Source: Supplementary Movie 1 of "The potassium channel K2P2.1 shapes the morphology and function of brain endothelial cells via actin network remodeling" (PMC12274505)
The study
The authors ask what the potassium channel K2P2.1 (gene Kcnk2) does in brain endothelial cells and in immune cell traffic at the blood-brain barrier, using cultured mouse brain endothelial cells and living mice with neuroinflammation.

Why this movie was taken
It is intravital two-photon imaging of the brainstem of an anaesthetised Rag2-/- cgn-/- mouse with passive EAE (a multiple sclerosis model), disease score 2, induced by transferring GFP-labelled MOG-specific Th17 CD4+ T cells. Green: T cells. Red: blood vessel, visualised by rhodamine-dextran given through a carotid catheter. It is a single-panel 3D rendering in a grid box. About 30 min of baseline (label "Baseline") is followed by spadin, a peptide inhibitor of K2P2.1 (label "+ 10µM Spadin i.a."). Printed clock (h:min:s): 0:00:00 to 0:59:29.995. Scale bar 50 µm. A rainbow bar marked "Time" is printed; what it colours is not stated. The main text also mentions a later ICAM1-blocking phase, but the movie legend lists only baseline and spadin.

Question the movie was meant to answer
How do T cells behave in and around the vessel during baseline and during spadin treatment, and does anything differ between the two?

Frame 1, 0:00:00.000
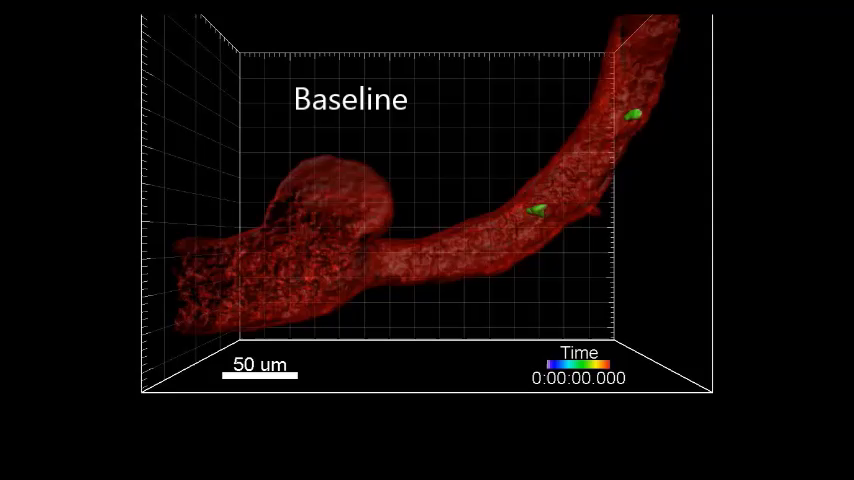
The system is the inflamed blood-brain barrier of a brainstem vessel, where the endothelium decides whether circulating T cells pass by, adhere or cross. Rhodamine-dextran fills the plasma and so outlines the lumen: a wide segment with a rounded bulge continues into a curved branch roughly 30 µm across. The endothelial cells lining it are unlabelled. The host's Rag2 deficiency removes its own T and B cells, and the GFP cells are transferred MOG-specific Th17 cells.

In such vessels, T cells are known to be captured from flow, arrest through integrins binding ICAM1 and VCAM1, crawl along the endothelium, and sometimes cross it. K2P2.1 is a leak potassium channel that helps hold the membrane potential negative; earlier work linked its loss to higher endothelial adhesion-molecule expression and more leukocyte entry. Spadin will test whether acute block changes T cell behaviour here, although it could also act on other cells that carry the channel.

At baseline the vessel holds few T cells: two, well separated along the curved branch. The lower one is angular, which suggests adhesion or crawling, since free-flowing cells would probably pass too fast to be rendered so compactly. One frame cannot show motion, and this projection cannot settle whether either cell lies inside the lumen or against its outer face.

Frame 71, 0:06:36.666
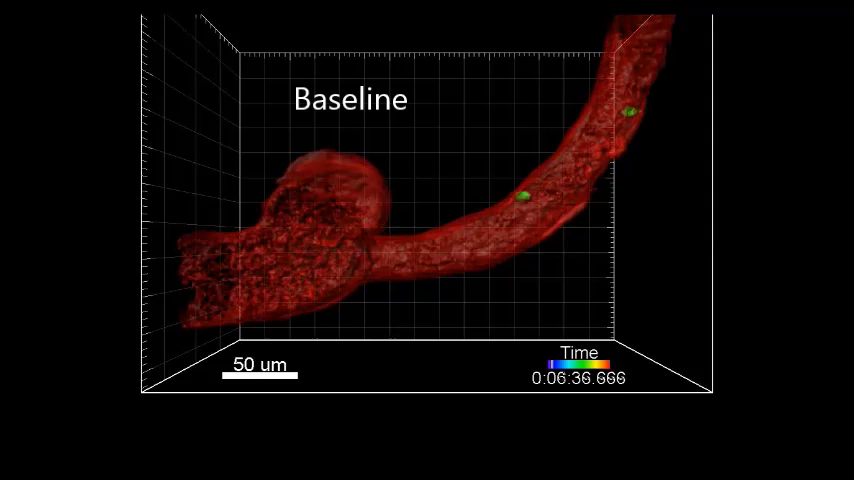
Both T cells stay with this vessel for more than six minutes, which strengthens the earlier reading that they are held at its wall; a cell carried in the plasma would leave within seconds. The upper cell keeps its place once the small shift of the whole vessel, probably tissue movement, is discounted, so it behaves as arrested. The lower cell creeps unevenly toward the inner side of the curve, a net shift of roughly 10 µm, or 1 to 2 µm/min, and goes from angular to more compact.

Such slow movement, partly across the vessel, suggests active crawling, with actin-driven protrusion and turnover of integrin bonds, more than passive drift. Crawling T cells in other inflamed CNS vessels often move several times faster, so this one is probably firmly held. The same motion would fit a cell on the outer face, which the projection cannot exclude. No T cell is gained or lost: baseline so far is sparse, stable attachment.

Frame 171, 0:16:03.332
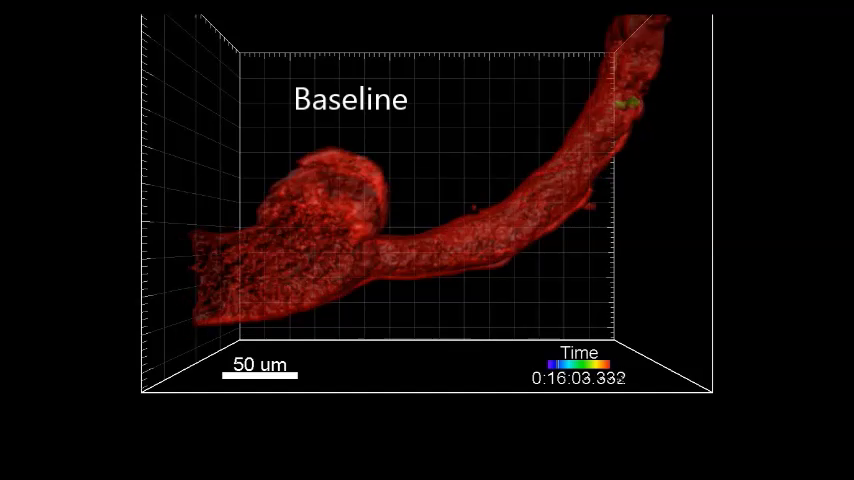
The endothelium keeps both T cells through most of this stretch of baseline, and the lower cell's disappearance at the end is probably a gap in detection more than release. The lower cell probes locally until at least 15:06, stretching, rounding and twice showing as two touching pieces (13:13 and 14:10), all within about 10 µm. Those pieces could be one stretched cell or two neighbours, so a count of two T cells is a minimum. At 16:03 it is not detected, with no visible track along or away from the vessel. The upper T cell gives its dimmest signal so far at that same moment and the bulge's rendering changes too, so both cells probably fell out of good imaging depth together. Release of integrin bonds into flow would also fit, but one missing time point cannot show it. Nothing here shows that it crossed the wall.

The upper T cell stays anchored but is not passive: it enlarges, becomes lobed, and by 15:06 extends about 15 µm, mainly across the vessel, before appearing as two dim pieces. Actin-driven probing around a persistent adhesion is probable. The earlier creep of the lower cell now looks like local wandering more than directed crawling.

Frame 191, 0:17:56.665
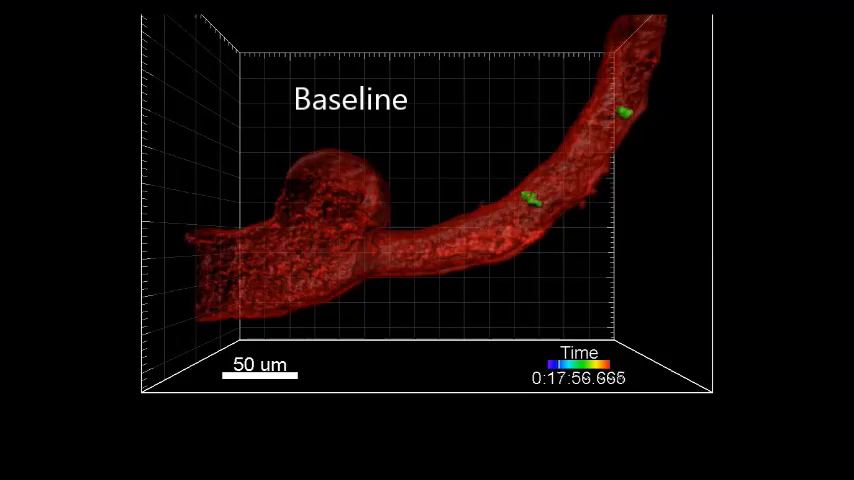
The endothelium still holds its lower T cell. By 16:59 a small GFP signal is back near the inner side of the curve, and by 17:56 it is a full, irregular cell about 16 µm long, within a few micrometres of where the cell lay at 15:06. That return to the same place supports intermittent detection over detachment. A new T cell arresting from flow at the same stretch of wall remains possible. The vessel's bulge also changes outline between these time points, which favours a shift in the imaged depth.

The upper T cell brightens and draws in from its stretched form, through a lobed shape, to a compact body about 10 µm across, displaced only a few micrometres. Its extension was thus a transient probe, probably actin-driven, around an adhesion that held. Baseline again shows two slowly remodelling, wall-associated cells, with no visible crossing.

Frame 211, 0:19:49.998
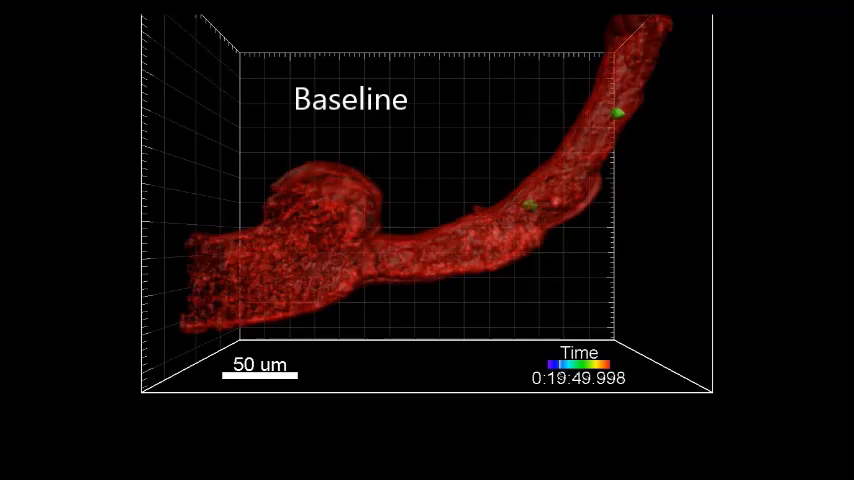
The inflamed endothelium keeps both T cells through this stretch of baseline, and neither makes progress along the vessel. Each moves about 5 µm, but the whole vessel shifts by a similar amount, so their true displacement relative to the wall is at most a few micrometres. That supports arrest with local shape change more than directed crawling.

The lower T cell goes from an elongated, irregular body to a compact oval by 18:53, then to a small, dim, lobed patch. Retraction of a protrusion would explain the first step. The later dimming could mean that it lies deeper or behind dextran-filled lumen, but does not show crossing. The upper cell appears as a thin band at 18:53 and is compact again a minute later, either brief flattening or incomplete depth sampling.

The vessel's contour changes too, with a rounded fold on the outer side of the curve. A depth shift is likelier than dilation or leakage, as no dextran spreads into the tissue.

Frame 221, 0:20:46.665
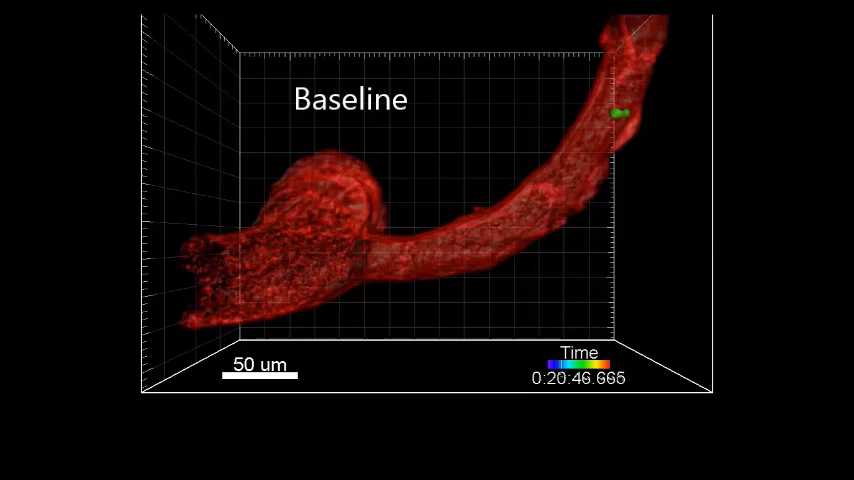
The lower T cell most likely stays at its site while its GFP signal fades almost completely. Only a faint speck remains, within about 5 µm of where the cell was a minute ago. This continues the dimming already under way and resembles the earlier gap at 16:03, after which a cell reappeared at the same place. A cell released into flow would more probably vanish outright than leave a residue, so a deeper position or masking by dextran-filled lumen fits better, although detachment or crossing cannot be ruled out.

The upper T cell holds its position but changes from a compact body of about 9 µm to a two-lobed one of about 13 µm, stretched across the vessel. This repeats its earlier extension along the same axis and is probably another actin-driven probe around a stable adhesion.

The outer fold of the curve is gone and a new outline appears beside the upper cell, again favouring a depth shift over real vessel remodelling.

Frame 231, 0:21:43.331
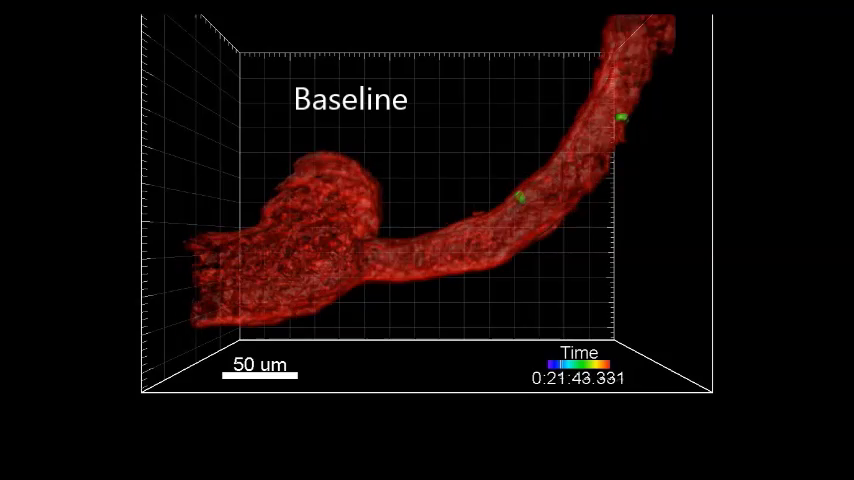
The lower T cell was most likely at its adhesion site throughout. Within a minute of fading to a speck, its GFP signal returns as a compact, ring-like body about 8 µm long, some 3 to 4 µm from that speck and on the same inner side of the curve. This second disappearance and return at one place strengthens the case for intermittent detection, through depth or masking by dextran-filled lumen, over release into flow. A new T cell arresting at the same site is possible but less likely.

The upper T cell draws in from its two-lobed, 13 µm form to about 8 µm, with only about 3 µm of displacement. Retraction of another brief probe around a lasting adhesion would fit, though incomplete depth sampling could exaggerate it. The cell now lies at the lumen's outer margin mainly because the dextran outline beside it has changed, so this is not evidence of crossing. Baseline still shows two held cells with little net movement.

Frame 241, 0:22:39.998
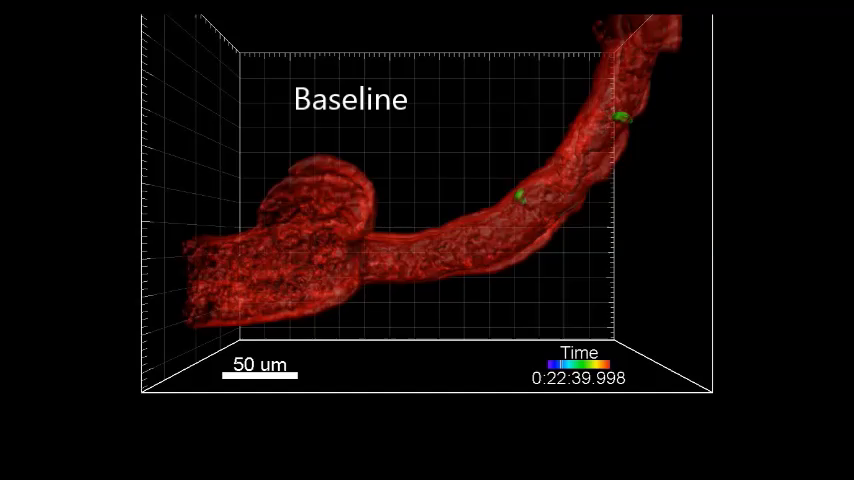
Both T cells remain held at the vessel wall, so baseline continues as firm attachment without visible travel or crossing. The upper cell widens again from about 8 to 13 µm, mostly across the vessel, while its centre barely moves. This is another extension along the axis it has used before, which fits repeated actin-driven probing around a lasting adhesion. Uneven depth sampling could still account for part of the change.

The lower cell keeps its site on the inner side of the curve and goes from ring-like to a small, irregular body with a faint tail. Its persistence after the last fade supports intermittent detection over release into flow.

The dextran-filled lumen again changes contour: the bulge narrows slightly and its folds stand out, while the upper branch becomes more irregular. These shifts of a few micrometres are probably tissue movement or depth sampling. No dextran is seen spreading outside the vessel, so gross leakage is not apparent.

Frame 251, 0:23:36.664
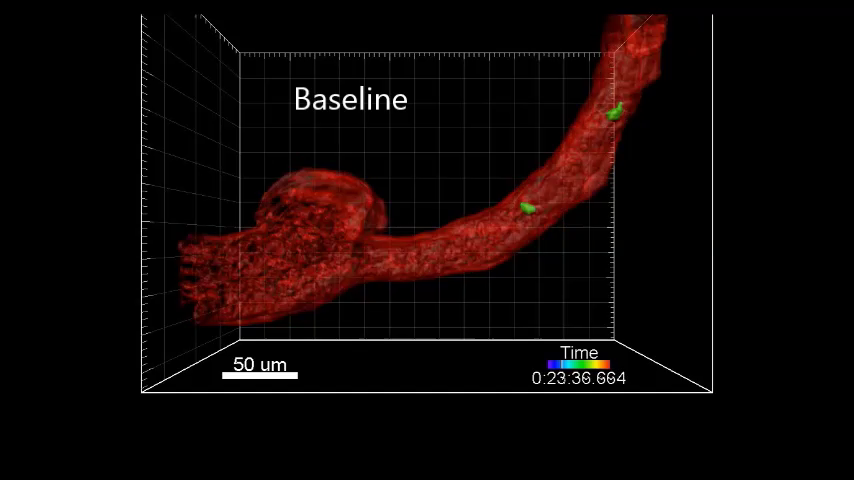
The lower T cell makes its largest shift in several minutes, while the upper one stays held and reshapes. The lower cell goes from a small, dim, tailed fragment to a brighter, compact oval about 10 µm long, and its centre moves about 9 µm from the inner margin of the curve toward the middle of the vessel's projection. Nearby vessel shifts less and not in the same direction, so some movement relative to the wall is likely. A short crawl around the wall would fit, but if only part of the cell was detected before, its recovery would exaggerate the step.

The upper T cell moves about 5 µm, much as the vessel beside it does, so it is probably still anchored. Its broad, crosswise form is replaced by a compact body with a thin process pointing roughly along the vessel, suggesting that probing is not confined to its earlier axis.

The bulge flattens and a second lobe shows beside it, more consistent with a depth or tissue shift than remodelling. No crossing is visible.

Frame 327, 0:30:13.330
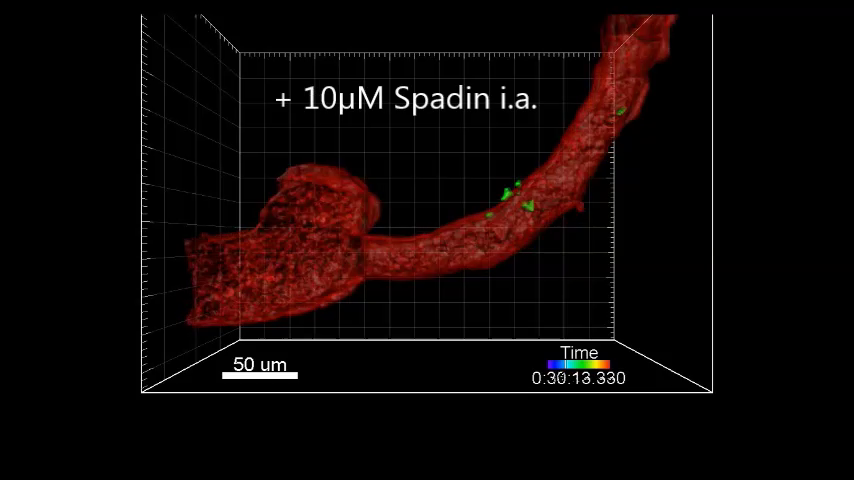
The inflamed endothelium gathers more T cell signal along the curve late in baseline, before any spadin: the 30:13 state is shown first under the baseline label and only then relabelled. At 24:33 the lower cell drops out while the upper one falls to its weakest so far, which looks like another shared detection gap. By 25:30 GFP lies about 15 to 25 µm away, toward the outer side of the curve. It is a full cell of about 13 µm at 27:23, fades by 28:20 and is not detected at 29:16. This is probably an additional T cell that arrested or came into the imaged depth.

The lower site gains signal too. A compact cell is back by 26:26, and at 27:23 a chain about 24 µm long stretches across the vessel, probably two T cells end to end. By 29:16 it is a two-lobed body about 15 µm long. At 30:13 several separate GFP bodies cluster there: one over the vessel, others at or just beyond its inner margin. New captures, cells spreading apart or fragmented detection could explain this, since the upper cell is again small and dim. Position outside the dextran outline does not prove crossing. Potassium channel block can depolarise cells quickly, but this cluster formed without it.

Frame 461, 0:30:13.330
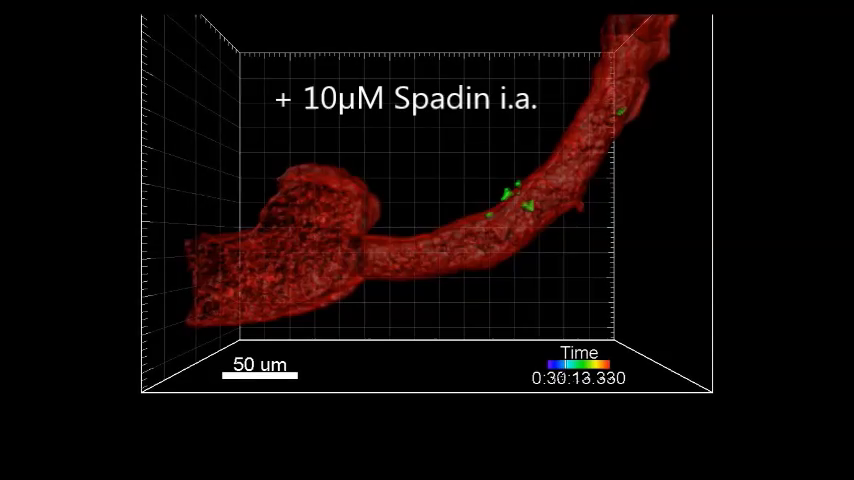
The system did not visibly change, because the movie holds on a single time point while the treatment is announced and the clock does not advance. The unchanged T cells therefore say nothing about firm arrest, or about how endothelial cells or T cells respond to spadin.

The held view does help with counting. Four GFP bodies lie within about 30 µm along the curve, but only two, the one over the vessel and the lobed one at its inner margin, approach the 8 to 10 µm expected of a whole T cell. The other two are about 4 to 5 µm across, so they are probably partly detected cells or pieces of a stretched neighbour. The local gain over baseline may thus be as small as one cell. With the small, dim upper cell, this is the starting state against which later spadin frames should be judged.

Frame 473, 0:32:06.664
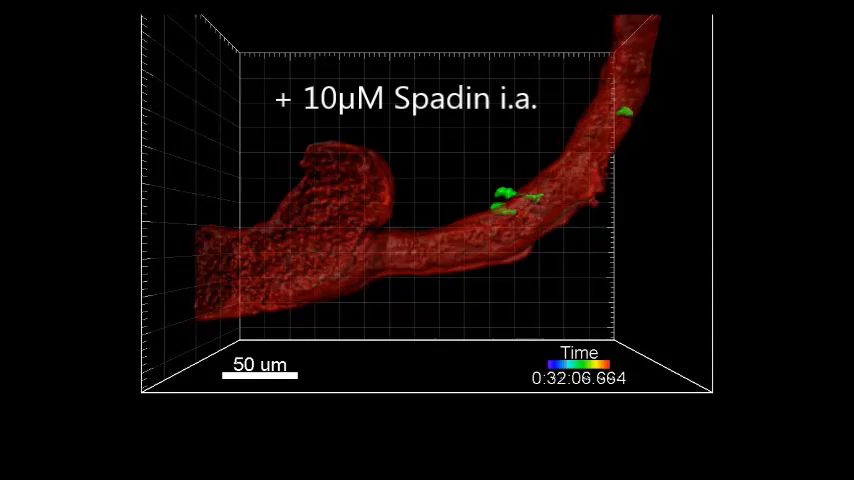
The inflamed endothelium now holds a cluster of probably three T cells on the inner side of the curve, about two minutes into the spadin phase. By 31:09 the four fragments resolve into three larger bodies, and by 32:06 these are elongated, about 12 to 17 µm long, with a thin process running between two of them. The earlier estimate that the local gain might be only one cell now looks low, since the faint patch beside the vessel has become a cell-sized body.

The cells stay within about 30 µm of each other, so stretching while attached, probably by actin-driven protrusion, fits better than travel. One body lies just beyond the dextran outline, but no passage through the wall is visible.

The upper T cell briefly spans about 20 µm across the vessel, as one stretched cell or two neighbours, then is compact again. Signal brightens at both sites as the vessel's contour shifts, so better depth sampling may contribute. Because the gathering began before spadin, it cannot yet be credited to channel block.

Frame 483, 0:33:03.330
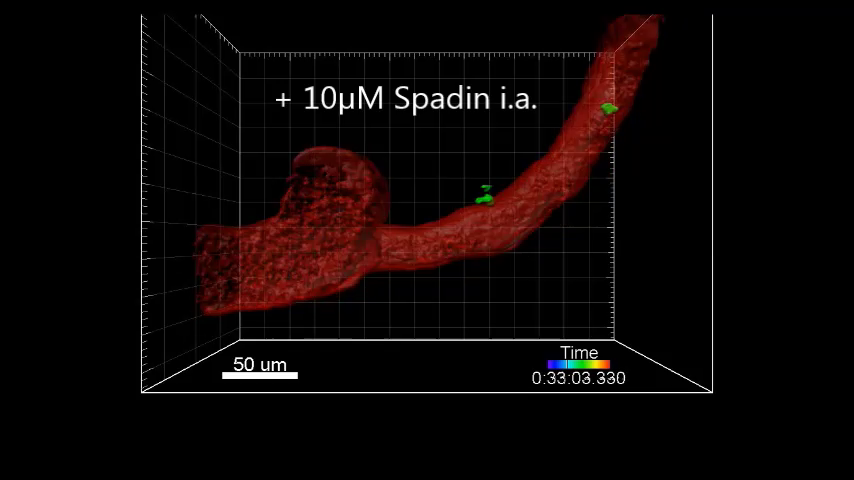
The endothelium keeps its T cell cluster through this third minute of spadin, but less of it is detected. The two bodies at the inner margin of the curve probably persist: they have moved about 12 µm, much as the adjacent vessel margin has, so this is mostly tissue shift rather than crawling. One remains about 12 µm long, while the other shrinks to a fragment of about 7 µm. The third body, which lay over the lumen, disappears along with its connecting process.

That third T cell could have released its integrin bonds into flow. Loss through depth or masking by dextran-filled lumen is at least as likely, since earlier gaps were followed by a return and the vessel contour changes here too.

The remaining signal touches or lies just beyond the dextran outline, which would fit cells outside the lumen, but no crossing was seen. The upper T cell stays compact, moving roughly with its vessel. No clear spadin effect has emerged.

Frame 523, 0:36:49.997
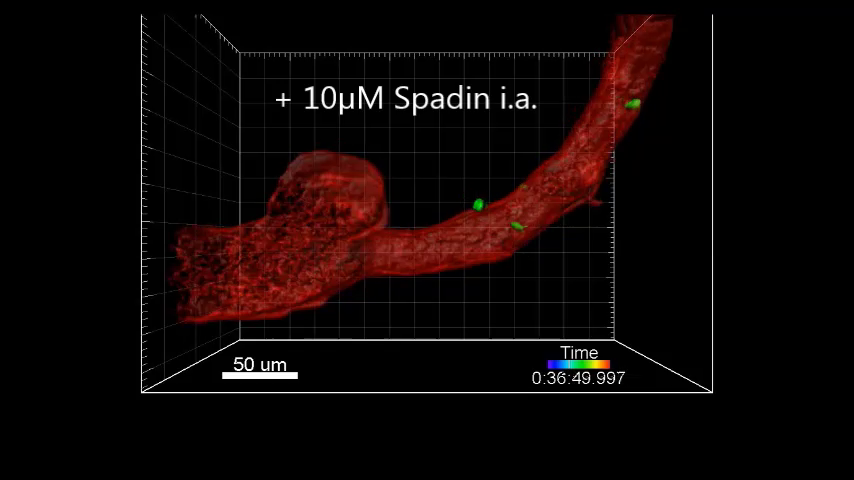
The inflamed endothelium now has GFP at three separate sites along the curve plus the upper T cell, against two cells for most of baseline. After the two fragments at the inner margin join into one lobed body at 33:59, two bodies appear over the vessel by 34:56, each 25 to 30 µm from it. New arrests or renewed detection explain this better than dispersal within a minute. The third cell's loss at 33:03 was therefore more likely a detection gap than release.

The margin cell extends to about 17 µm at 35:53, then contracts to about 8 µm, probably an actin-driven probe around a held adhesion. It has stayed at or just outside the dextran outline throughout, favouring an extraluminal position, though no crossing was seen. One newer body persists over the vessel, shifting about 10 µm along it; the other fades to a speck. The upper cell remains anchored.

A small dextran-filled spur shows on the outer curve. The same spur has come and gone there since the first minute of baseline, so it is probably a side branch at the edge of the imaged depth and not a leak caused by spadin. The higher count is compatible with spadin-enhanced adhesion, but the gathering began before treatment.

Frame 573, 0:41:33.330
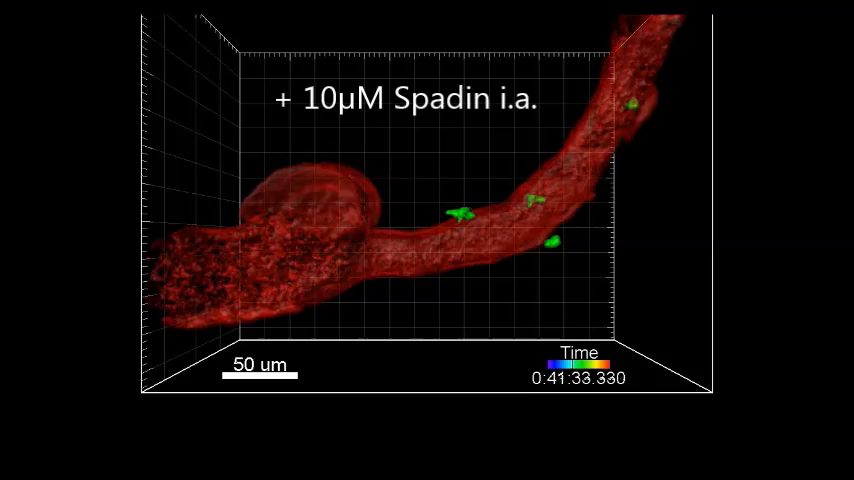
The inflamed vessel now holds T cells at four sites, including a third site on the curve, just beyond its outer margin. At 36:49 one T cell lay over the lumen. By 37:46 two cell-sized signals run from there past the outer edge, and by 38:43 a dim part over the edge adjoins a brighter part outside. From 39:39 the signal lies outside the dextran outline, about 27 µm from its start. If this is one cell, it moved at roughly 10 µm/min, the first clear travel so far and within the 8 to 15 µm/min reported for T cells crawling in inflamed spinal cord vessels (PMC5387098). Because the signal is about twice one cell's size at 37:46 and 38:43, two cells detected in turn are as likely. Crossing the endothelium would fit, but so would crawling around the outer face.

On the inner margin, two separated bodies at 38:43 become one stretched signal of about 20 µm by 40:36, then an irregular form with short processes, probably an actively probing cell or a touching pair. The faded speck regains substance, supporting another detection gap. The upper cell stays anchored.

More motile, seemingly extraluminal T cells differ from most of baseline, but spadin's contribution remains unproven because the gathering began earlier. The late bulge change probably reflects tissue or depth shift.

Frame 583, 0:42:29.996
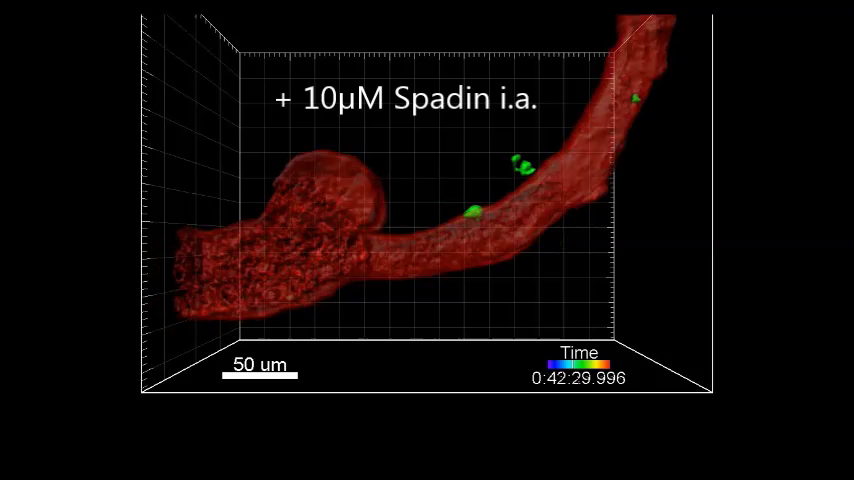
The inflamed vessel shows a redistributed T cell signal, and changing detection explains this better than a burst of migration. The T cell beyond the outer margin and the one over the lumen both disappear, while a lobed body with a separate small piece, about 16 µm overall, appears 5 to 15 µm beyond the inner margin. Reaching there from the lumen site would take about 25 µm in under a minute, possible only for a very fast T cell. A cell entering the imaged depth is likelier, since the vessel shifts by several micrometres and its bulge changes outline.

The outer T cell, if truly extraluminal, could not have been swept away by flow, so its disappearance is probably also a matter of depth or detection and does not report detachment.

The inner-margin T cell contracts from about 19 to 12 µm and moves about 8 µm with its vessel, consistent with retraction around a held adhesion. The upper cell stays put but shrinks. Signal outside the dextran outline persists under spadin, but no crossing is seen.

